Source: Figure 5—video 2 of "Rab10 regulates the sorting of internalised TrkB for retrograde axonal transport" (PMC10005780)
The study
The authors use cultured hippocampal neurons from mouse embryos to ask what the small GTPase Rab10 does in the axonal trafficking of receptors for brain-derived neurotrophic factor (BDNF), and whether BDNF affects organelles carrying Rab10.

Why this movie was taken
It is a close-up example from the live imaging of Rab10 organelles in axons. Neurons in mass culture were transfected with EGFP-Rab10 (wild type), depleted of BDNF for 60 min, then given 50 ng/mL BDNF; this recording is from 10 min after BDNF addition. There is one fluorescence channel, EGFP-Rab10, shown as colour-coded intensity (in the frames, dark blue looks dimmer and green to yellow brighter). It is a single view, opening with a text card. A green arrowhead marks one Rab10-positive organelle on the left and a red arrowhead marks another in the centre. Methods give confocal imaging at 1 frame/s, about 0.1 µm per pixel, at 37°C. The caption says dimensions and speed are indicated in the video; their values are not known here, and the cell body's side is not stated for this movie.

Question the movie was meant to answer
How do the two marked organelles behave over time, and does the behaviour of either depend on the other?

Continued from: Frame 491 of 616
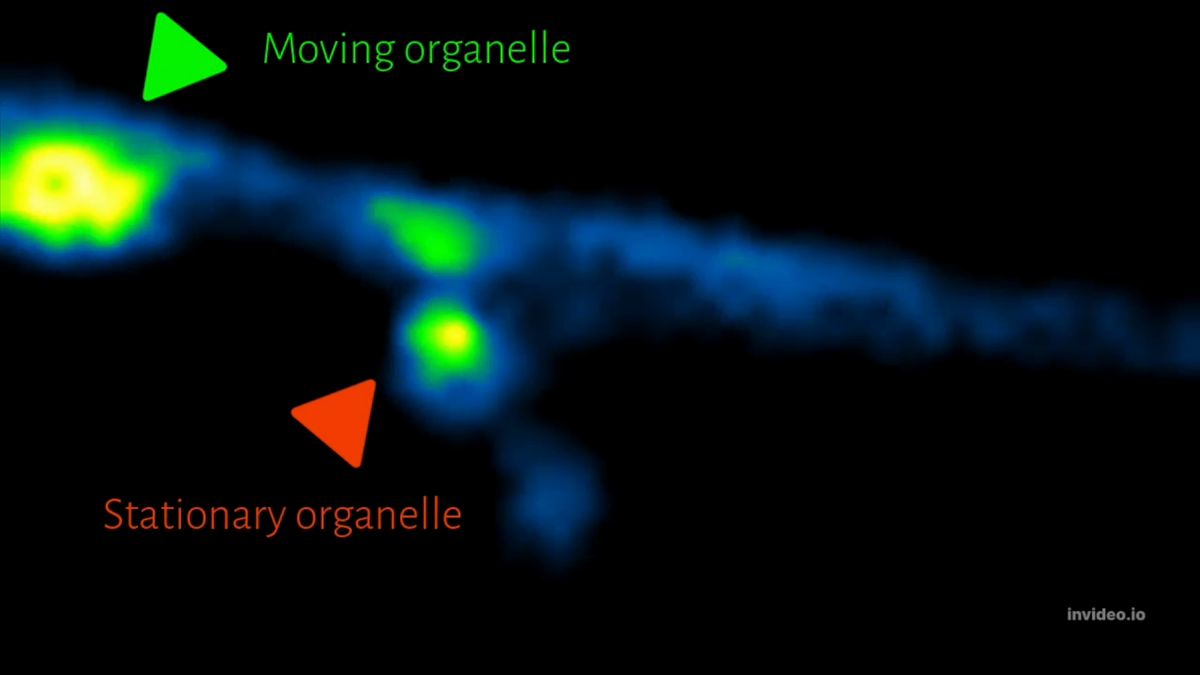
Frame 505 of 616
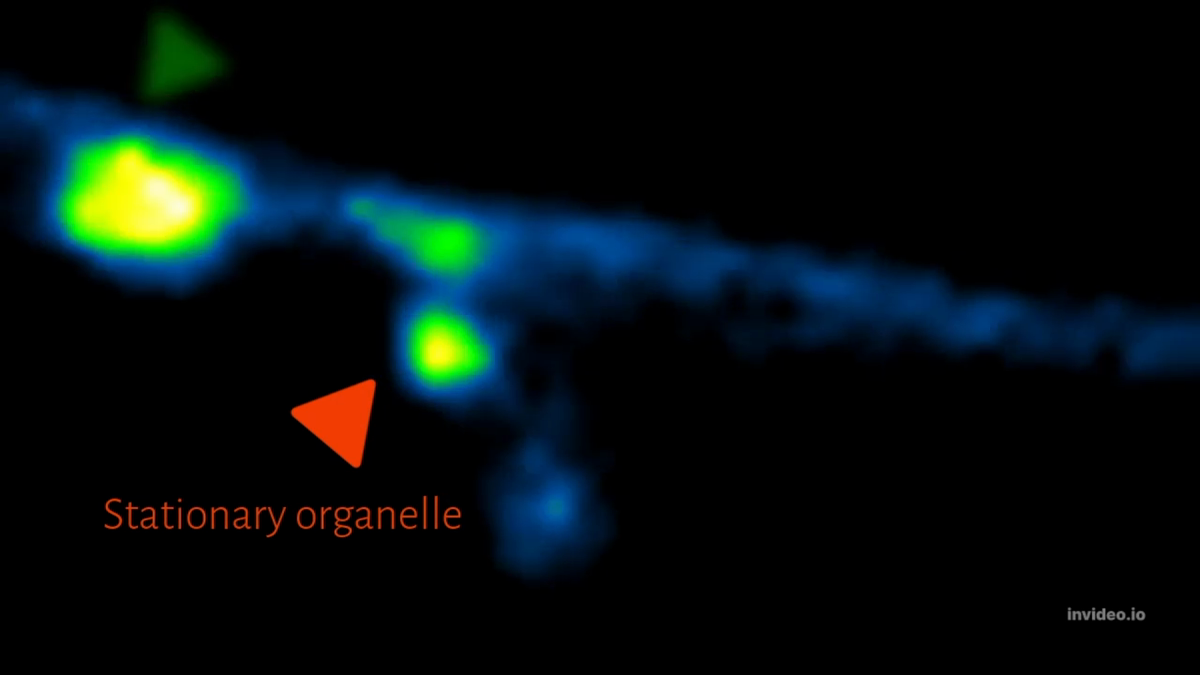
The axon now carries the left Rab10 accumulation persistently toward the branch, which supports a motor-driven advance over the earlier jostling. Its leading edge gains about 0.7 µm, its rear enters the field, and no reversal is visible. If the stated 33x playback holds, this takes roughly 15 s, or about 0.05 µm/s, far below an unhindered motor run.

Size may explain the slowness. The accumulation is about 1.6 µm long, and the shaft bulges around it but narrows behind, so the widening travels with the cargo; my suggestion that a wider stretch of axon held it now looks wrong. In other neurons, axons dilate around large cargoes and their cortical actomyosin resists passage. A faint spot beyond the junction shifts about 1 µm early on, perhaps a smaller, faster carrier.

The branch body stays compact beside the junction, its neck filling and thinning again. About 0.9 µm still separates the advancing organelle from the shaft body's thin extension, so no contact is visible yet.

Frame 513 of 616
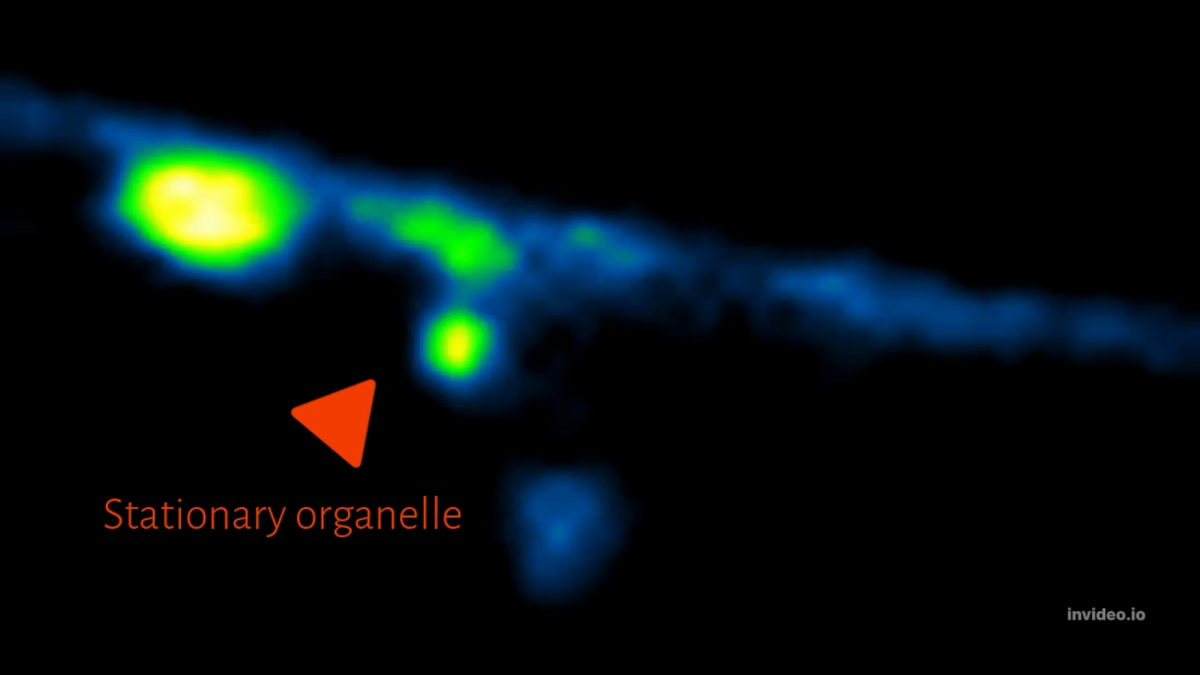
The axon keeps driving the large Rab10 organelle toward the branch. Its front and rear both gain about 0.5 µm without a visible pause, so the whole body is moving and not just extending. If the playback rate holds, the speed remains about 0.05–0.06 µm/s, consistent with motors working against a tight fit: the shaft still bulges around the cargo and narrows behind it. The internal peaks change places during the advance, suggesting a cluster shuffling or a lobed organelle rolling.

The shaft body at the junction brightens into a band along the axon, while the branch body shrinks slightly but stays beside the junction. This could be Rab10 membrane shifting back into the shaft, but similar swings occurred earlier, so it need not be a response to the approach. Both bodies and the branch tip shift about 0.1–0.2 µm, probably because the neurite moves.

Only about 0.35 µm of dim shaft now separates the organelle from this band, close to what light microscopy can resolve. Contact with the shaft body may be imminent, but none with the branch body is visible.

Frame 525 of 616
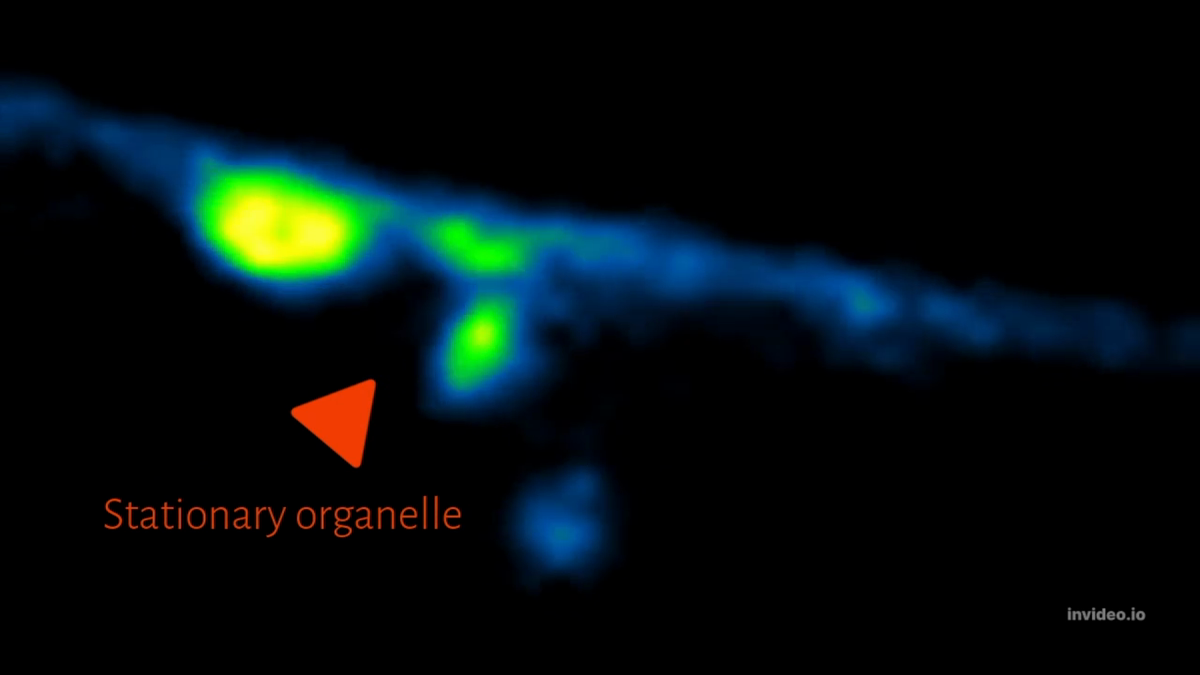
The axon stalls its large Rab10 organelle just short of the branch, then releases it in a burst. It holds position for most of the interval and then advances about 0.6 µm at the end. If the playback rate holds, that is roughly 0.15 µm/s, about three times its earlier pace, so transport is stop-and-go and my impression of a steady drive was incomplete. Obstruction, a tether or opposing motors could explain the stall. A dimmer centre appears intermittently, which could mean Rab10 on the membrane of one large organelle or a loosely packed cluster.

During the stall, the shaft body gathers toward the junction and its neck to the branch body refills. The branch body stretches toward the shaft and dims, and the neck then thins again. This begins before the burst, so touch cannot have triggered it, and similar swings occurred earlier.

A thin Rab10-positive thread now links the organelle to the shaft body, perhaps contact or a tubule, though blur could bridge them. The branch body remains untouched and has not departed.

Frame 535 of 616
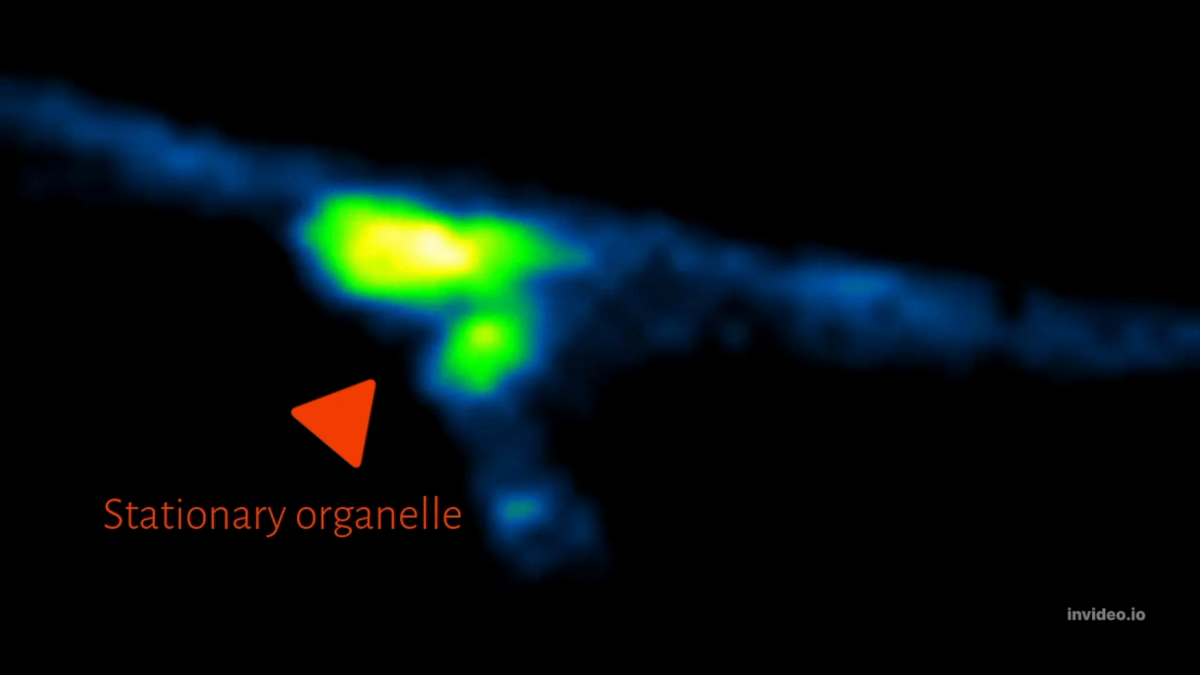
The large Rab10 organelle reaches the branch point and joins the shaft body, the first convincing contact in this movie. Its rear advances about 0.9 µm, roughly 0.08 µm/s at the stated playback rate, so the burst settles into slower but continued progress. A narrow dim gap persists at first, so the earlier thread was probably not a stable link. The front lobe then closes the gap, and the brightest signal moves to the contact side. Two overlapping Rab10 organelles would add their fluorescence there, so this fits close apposition or tethering as well as fusion.

The branch body stays in place below the junction, rounding up and regaining a bright peak while its neck fills. Rab10 signal now runs continuously from the large organelle to it, mostly via the shaft body, but similar swings preceded contact. The stalk also fills faintly and the tip bends nearer, probably neurite movement or small carriers. The encounter has occurred, but no release has followed yet.

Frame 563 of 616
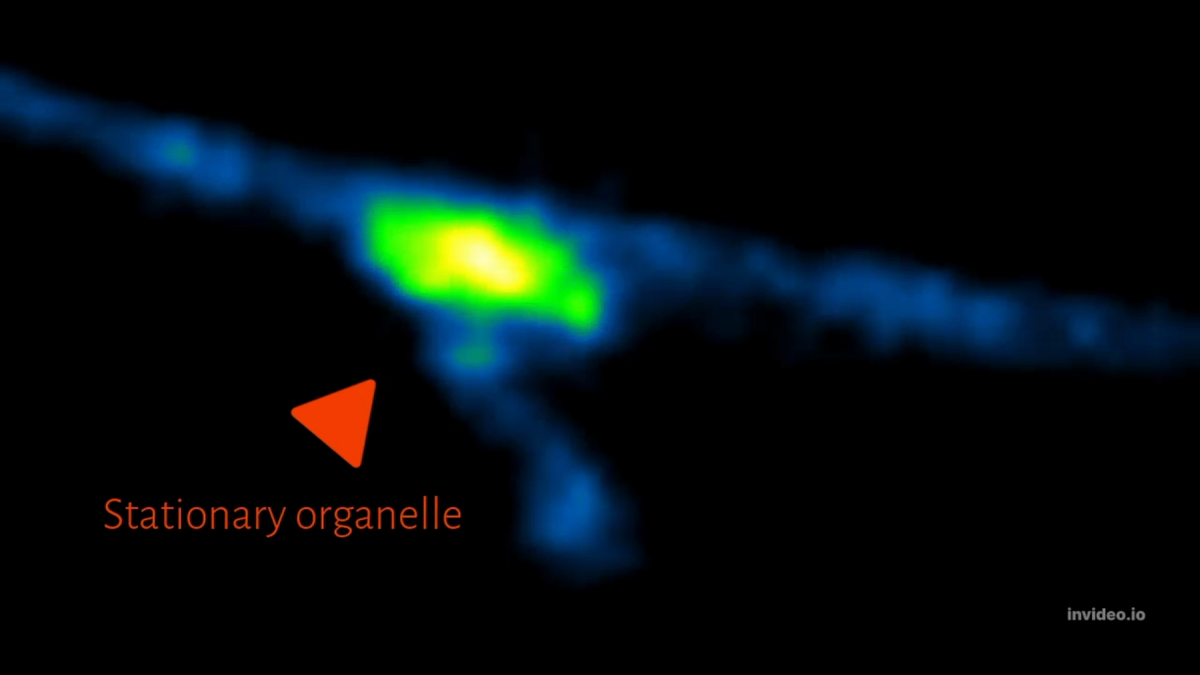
The branch gives up most of its Rab10 while its resident body touches the large organelle, the first candidate for a release. After contact the branch body roughly doubles its displayed signal and lengthens into a column continuous with the shaft mass. Then, about 20 s after the two first met, the column collapses toward the shaft within a few seconds, leaving only a faint spot below the junction. Over the next 10 s or so the shaft mass pushes a Rab10-positive lobe about 0.5 µm forward, past the branch and along the shaft's lower side. Captured membrane pulled by shared motors, fusion, or simple overlap could all produce this sequence; the lobe's timing suggests, without proving, that branch membrane moved into it.

Contact does not speed the large organelle: its rear advances about 0.5 µm in roughly 30 s at the stated playback, or 0.02 µm/s, slower than its approach. The front first stands still and then gains a similar distance as the lobe extends, so the combined mass keeps its length while it crowds the junction.

Dependence remains unproven, because the branch body vanished and returned before any contact. The branch tip also swings about 0.4 µm, so bending or focus may contribute. Sustained joint movement beyond the junction would strengthen the case.

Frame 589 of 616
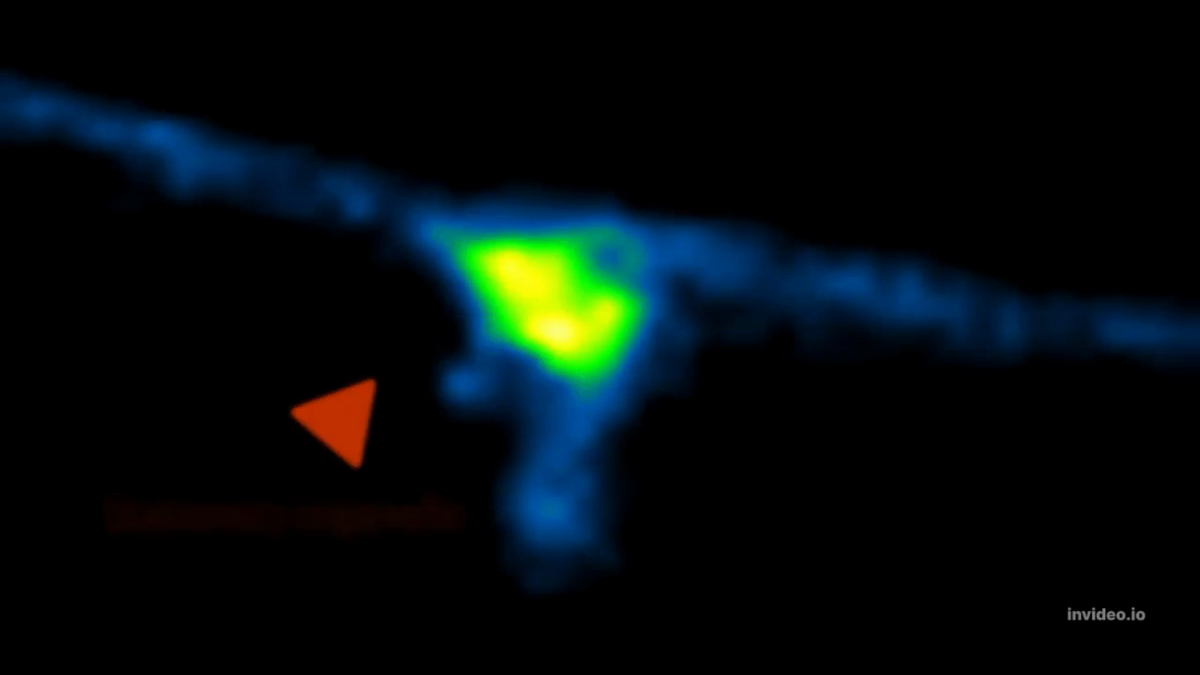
The large Rab10 organelle and the membrane it met at the branch now move on together, stop-and-go as before. The combined mass stalls for most of the interval, then its rear advances about 0.7 µm near the end, around 0.07 µm/s at the stated playback, which carries it past where the branch had joined the shaft. The marked "stationary" organelle is no longer distinct there; only a faint side bud remains. This strengthens the case for capture or fusion, although loss of focus could also hide it, and no separate organelle has departed.

The branch is remodelled too. Its stalk hooks, then straightens with its root about 0.9 µm farther along the axon, while its tip shifts much less; the passing cargo probably stretches or drags the neurite. The front lobe, which I described as passing the branch, instead tapers into this displaced stalk before retracting into a compact mass. A dim-centred ring then appears beside the shaft, possibly a vacuole-like organelle or looped membrane.

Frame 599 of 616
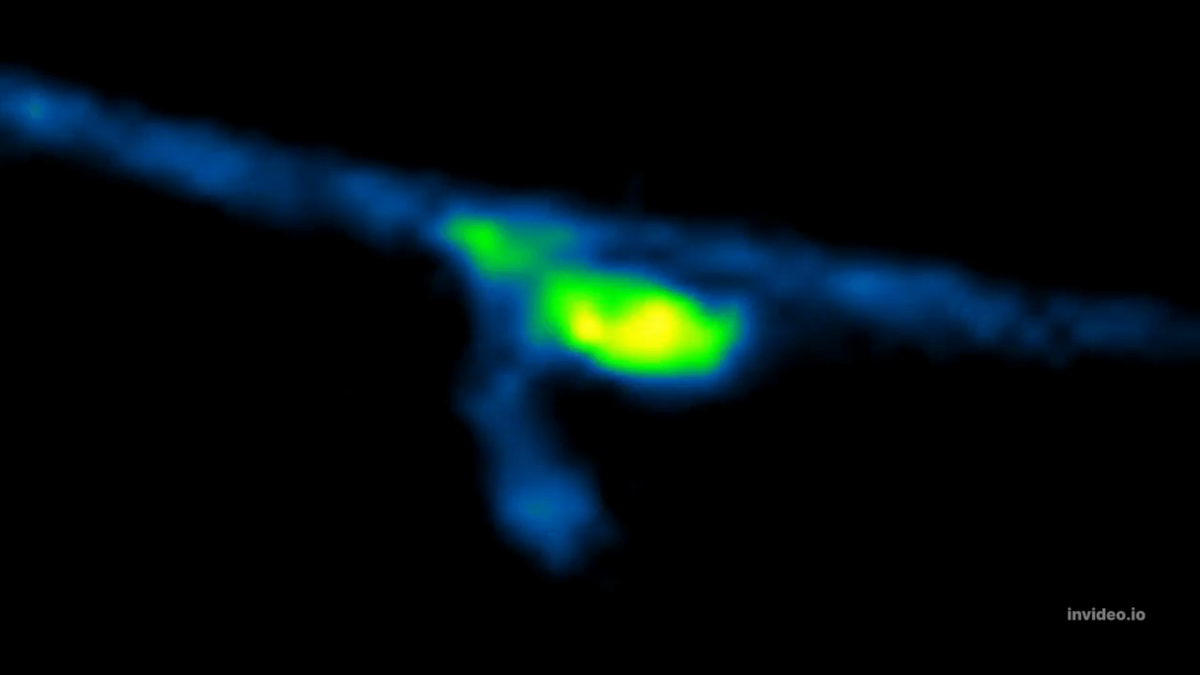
The axon moves the larger part of the joined Rab10 mass beyond the branch but leaves a smaller part at the junction, so my claim that the whole mass moves on together was too simple. The main body gains about 0.7 µm, roughly 0.06 µm/s at the stated playback, without a clear stall. Its rear first draws out into a thin tail, which then becomes a separate patch while the connection dims. The whole field, shaft included, loses about half its signal for one image midway, probably a focus or illumination lapse, so brightness changes across that image are unreliable, but the tail is present before it and the patch stays after it. Motor pull on the front and a tether at the junction could stretch a shared membrane this way, but two unfused organelles separating would look similar. Either part could contain the marked "stationary" organelle.

The leading body now sits beside the shaft, whose faint signal continues past it, so it may occupy a lateral bulge. The stalk reappears near its original root, running through the former side bud, which suggests elastic recoil once the cargo passed, or earlier overlap. The dim-centred ring vanishes, weakening the vacuole reading.

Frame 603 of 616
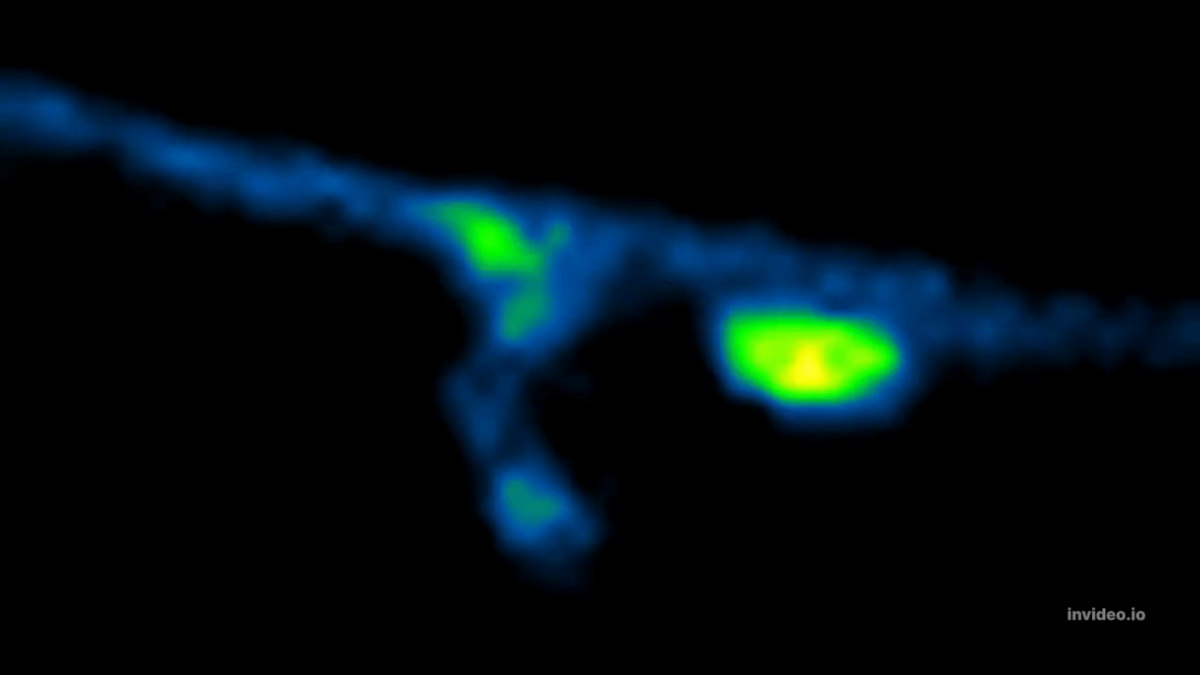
The large Rab10 organelle breaks free of the branch point and speeds up. Its centre advances about 1.5 µm, and nearly 0.9 µm of that comes at once, front and rear together, as its link to the junction is lost. At the stated playback the run averages about 0.35 µm/s, the fastest so far and close to ordinary motor transport. Release of a tether or a tight fit would explain the change. Because the whole body jumps at nearly constant length, recoil of a snapped membrane link can account for only a small part of it.

Rab10 left at the junction resolves into a stronger shaft body and a weaker spot at the branch root, about 0.75 µm apart, much like the original pair but dimmer. The shaft body lies about where it did just before contact. The marked "stationary" organelle may therefore have partly stayed, weakening my case for capture. The departing body is no larger or brighter than on approach, and covers slightly less area, so no membrane gain shows.

It travels beside the main shaft signal, in a lateral bulge or perhaps a thin adjoining neurite.

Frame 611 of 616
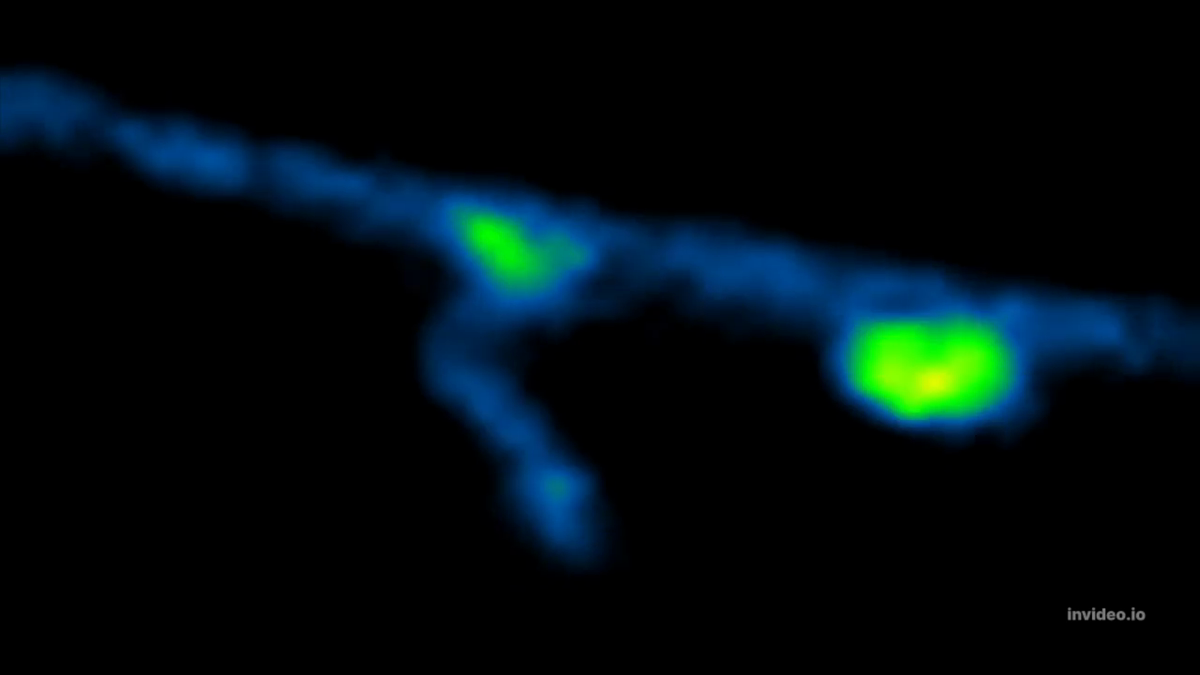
The axon keeps carrying the large Rab10 organelle away from the branch, but the burst that followed its release does not last. Its centre advances about 1.1 µm in small steps without reversing, or roughly 0.12 µm/s at the stated playback. It still runs along one side of the shaft, rounding slightly. A weak Rab10 patch appears in the adjacent shaft, briefly joins it as a bud and is then no longer distinct, perhaps a small carrier meeting it or a short tubule reaching toward the microtubules.

At the junction, the branch-root spot merges into the shaft body, leaving one residual cluster that does not follow the organelle, and the stalk holds only faint signal. My "much like the original pair" was therefore short-lived. Contact may have helped draw the branch body into the shaft, but similar withdrawal occurred before contact. Full capture and joint departure are not shown, and with the soma's side unknown, the motor cannot be inferred.

